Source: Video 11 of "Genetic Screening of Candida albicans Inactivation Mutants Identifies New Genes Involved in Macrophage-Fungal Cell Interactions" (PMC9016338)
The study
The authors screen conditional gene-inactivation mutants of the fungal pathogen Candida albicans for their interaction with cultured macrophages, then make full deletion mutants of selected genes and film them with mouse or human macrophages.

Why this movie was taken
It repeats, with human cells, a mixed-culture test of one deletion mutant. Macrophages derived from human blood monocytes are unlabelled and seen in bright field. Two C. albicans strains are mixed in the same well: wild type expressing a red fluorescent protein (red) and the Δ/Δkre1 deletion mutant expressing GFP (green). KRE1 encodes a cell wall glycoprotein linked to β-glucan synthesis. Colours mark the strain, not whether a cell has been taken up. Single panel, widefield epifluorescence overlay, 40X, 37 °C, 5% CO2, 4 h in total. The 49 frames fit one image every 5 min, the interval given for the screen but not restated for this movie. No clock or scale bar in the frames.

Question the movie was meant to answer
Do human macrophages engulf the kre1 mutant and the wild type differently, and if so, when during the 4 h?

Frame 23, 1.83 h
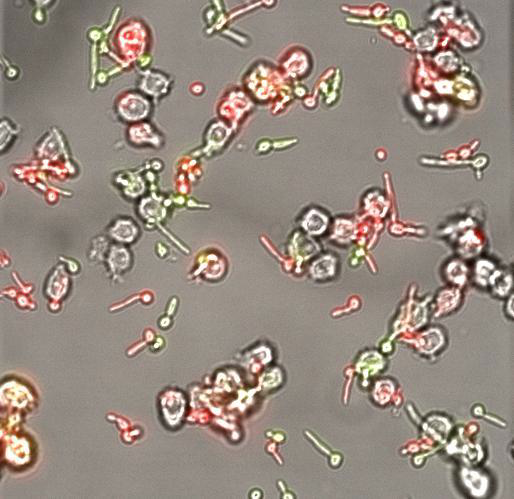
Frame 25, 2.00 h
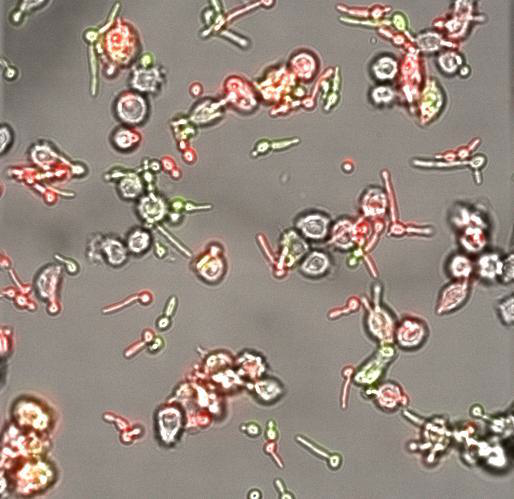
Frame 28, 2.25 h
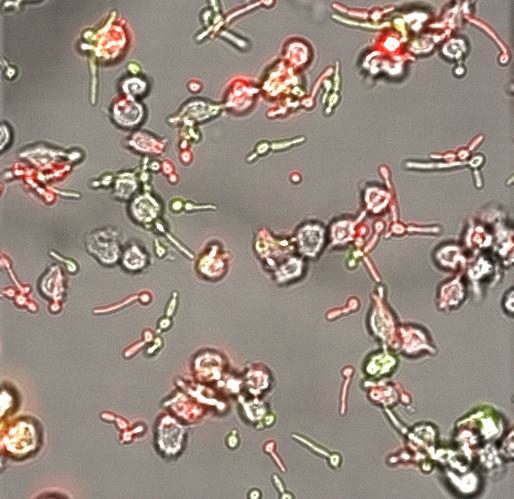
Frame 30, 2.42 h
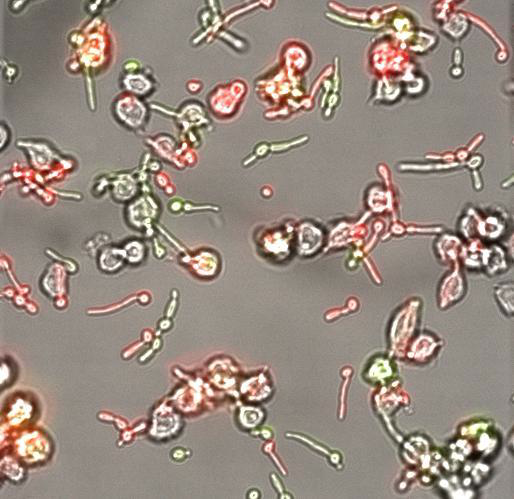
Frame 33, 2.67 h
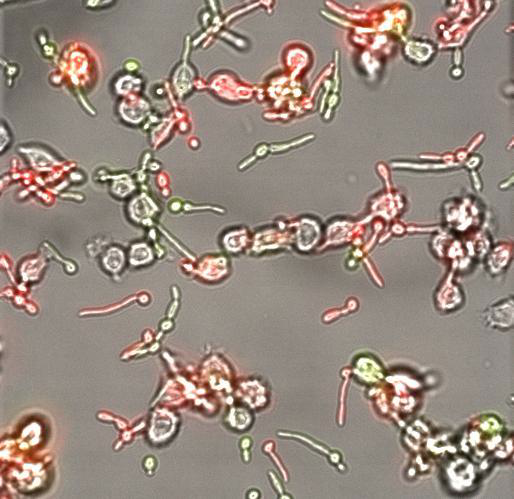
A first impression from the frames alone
One tube of a wild-type cell slows and swells at its tip beside a macrophage while its sister tube stays slender. Frames: the upright tube is straight and evenly narrow up to 2.00 h. From 2.17 h its end is a wider, elongated bulb that persists, with little further lengthening for about an hour; a small new knob tops the bulb after about 3.4 h. The sister tube of the same mother remains narrow and keeps extending toward the right-hand macrophages until they cover it. Knowledge: swollen tips can reflect loss of apical polarity, wall stress or a shift toward yeast or pseudohyphal growth. Inference: local attack or pressure by the macrophage may disturb one tip, with the sister as an internal comparison. A free short wild-type cell below also looks broad-bodied, so contact may not be needed.

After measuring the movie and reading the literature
Fungal tube swells at tip, macrophage not needed
One wild-type Candida tube lying against a macrophage stops lengthening, swells at its end and then buds, but some tubes in the same movie whose tips touch no macrophage do so too, so contact is not required and the change looks like ordinary pseudohypha-like growth.

What cannot be said comes first: the cause was not tested. Only one macrophage-held tube could be scored, so swelling with and without contact cannot be compared as rates, and septa, nuclei and pH were not imaged.

What is seen is clear. A wild-type Candida cell right of centre sends out two tubes. One passes along a macrophage. It lengthens at about 29 px/h until 1.83 h, slows to about 17 and then about 5 px/h, while its tip widens from 6-7 to 11-12 px beyond a neck of about 6 px. Swelling starts at 1.92-2.00 h; at about 3.4 h the bulb grows a knob. The outline is sharp and continuous, so this is not a stuck yeast or a defocused bend. The sister tube kept lengthening at about 34 px/h, its shaft slender, until macrophages covered it.

Contact is not required. Of ten wild-type tubes whose tips were free of macrophages, two formed a clear bulb with a neck, three a milder broadening, and five stayed slender. One free cell reached 11.6 px over the same period and restarted growth at about 3.4 h, like the upright tube. Another bulbed before any macrophage reached it. One isolated tube in Video 9 formed a terminal bulb while its mother budded; one isolated cell in Video 12 had a broad compartment and then restarted at tip and mother. One crop of Video 5 showed no bulb.

The best reading, inferred from shape, is a shift to pseudohypha-like or bud-like growth in some cells. The source says its strains end as 'pseudo-hyphae/filamentous' cells, and older work quoted by Alonso et al. describes tubes swelling into elongated buds when medium pH falls. Against this, half of the free tubes and the sister stayed slender, so macrophage grip may have contributed: partly engulfed hyphae grow at about half rate and apices inside phagosomes swell. Alonso et al. saw no swelling outside macrophages; the free bulbs here differ, but rest on few cells and are probably pseudohyphae.

One side finding: decoded Videos 10 and 11, labelled as different mutants, are pixel-identical in all 49 frames, and this field appears in Figure 6B as opy1. The green cells may not be kre1, and figure hours do not fit a 5-min interval. Neither changes the wild-type observation.

Verdict: observation confirmed, macrophage cause not supported, biology ordinary.

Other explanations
1. Macrophage grip slows or disturbs this tube, alone or as a contributor (about 25%). For: the macrophage lies on the shaft from about frame 17 and wraps it by about frames 31-36; the untouched sister kept extending; 5 of 10 free tubes never swelled; partly engulfed hyphae grow at about half rate, 0.11 v 0.198 um/min, in PMC5897098; apices inside phagosomes swell in PMC11482207. Against: clear bulbs on 2 of 10 free tips here and on 1 isolated tube in Video 9; the bulb lies outside the macrophage; the tube kept growing at about 29 px/h for about half an hour after contact began.
2. Attached second yeast, bend or defocus (about 3%). Against: continuous growth with a sharp outline over more than 20 frames.
3. Change of medium or imaging stress in the well (pH, nutrients, light) as the trigger of the shift (about 20%, overlapping the best explanation). Against: half of the free tubes stayed slender. Not testable here.

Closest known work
PMC11482207 (opened; Alonso 2024, Hyphal swelling induced in the phagosome of macrophages): nearest. Same - apices stop elongating, apical compartments swell (maximum/septal ratio >=2), and a subset resumes polar growth resembling pseudohyphae, over about 4 h. Differs - internalised filaments in mouse macrophages; swelling 'never observed in non-internalized filaments', whereas here bulbs lie outside macrophages. It quotes Buffo 1984 (not opened) on tubes swelling into elongated buds after a pH drop, the closest match to the free cells. Left as new: only the presence of bulbs on free or protruding tips in this co-culture, in a few cells, probably ordinary pseudohyphal growth.
PMC5897098 (opened, passages; Maxson 2018): partly internalised hyphae grow at about half rate; no tip bulbs in the passages read.
PMC8053999 (opened, passages; Bain 2021): folding slows hyphae; no tip swelling in the passages read.
PMC3873432 (abstract only): pseudohyphae are ellipsoidal with constrictions at septal junctions.
PMC8139900, PMC7439482 (abstracts only): hypha-to-yeast transition, no macrophages.

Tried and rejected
First width script locked onto the hollow bright centre of the bulb; replaced by one needing a minimum darker than background, which measures both slender shafts and visible bulbs. That failed on the sister tube, so a column-by-column version was used. Video 9 widths use bright rims instead of dark outlines because focus differs, so they are not compared with the main movie. Video 10 rejected as a replicate. Micrometre conversion rejected: Figure 6 scale bars gave implausibly small cells. The 10-tube count is by eye, in one field, not blinded, and omits tips hidden in clusters; a contacted-versus-free test was not possible.

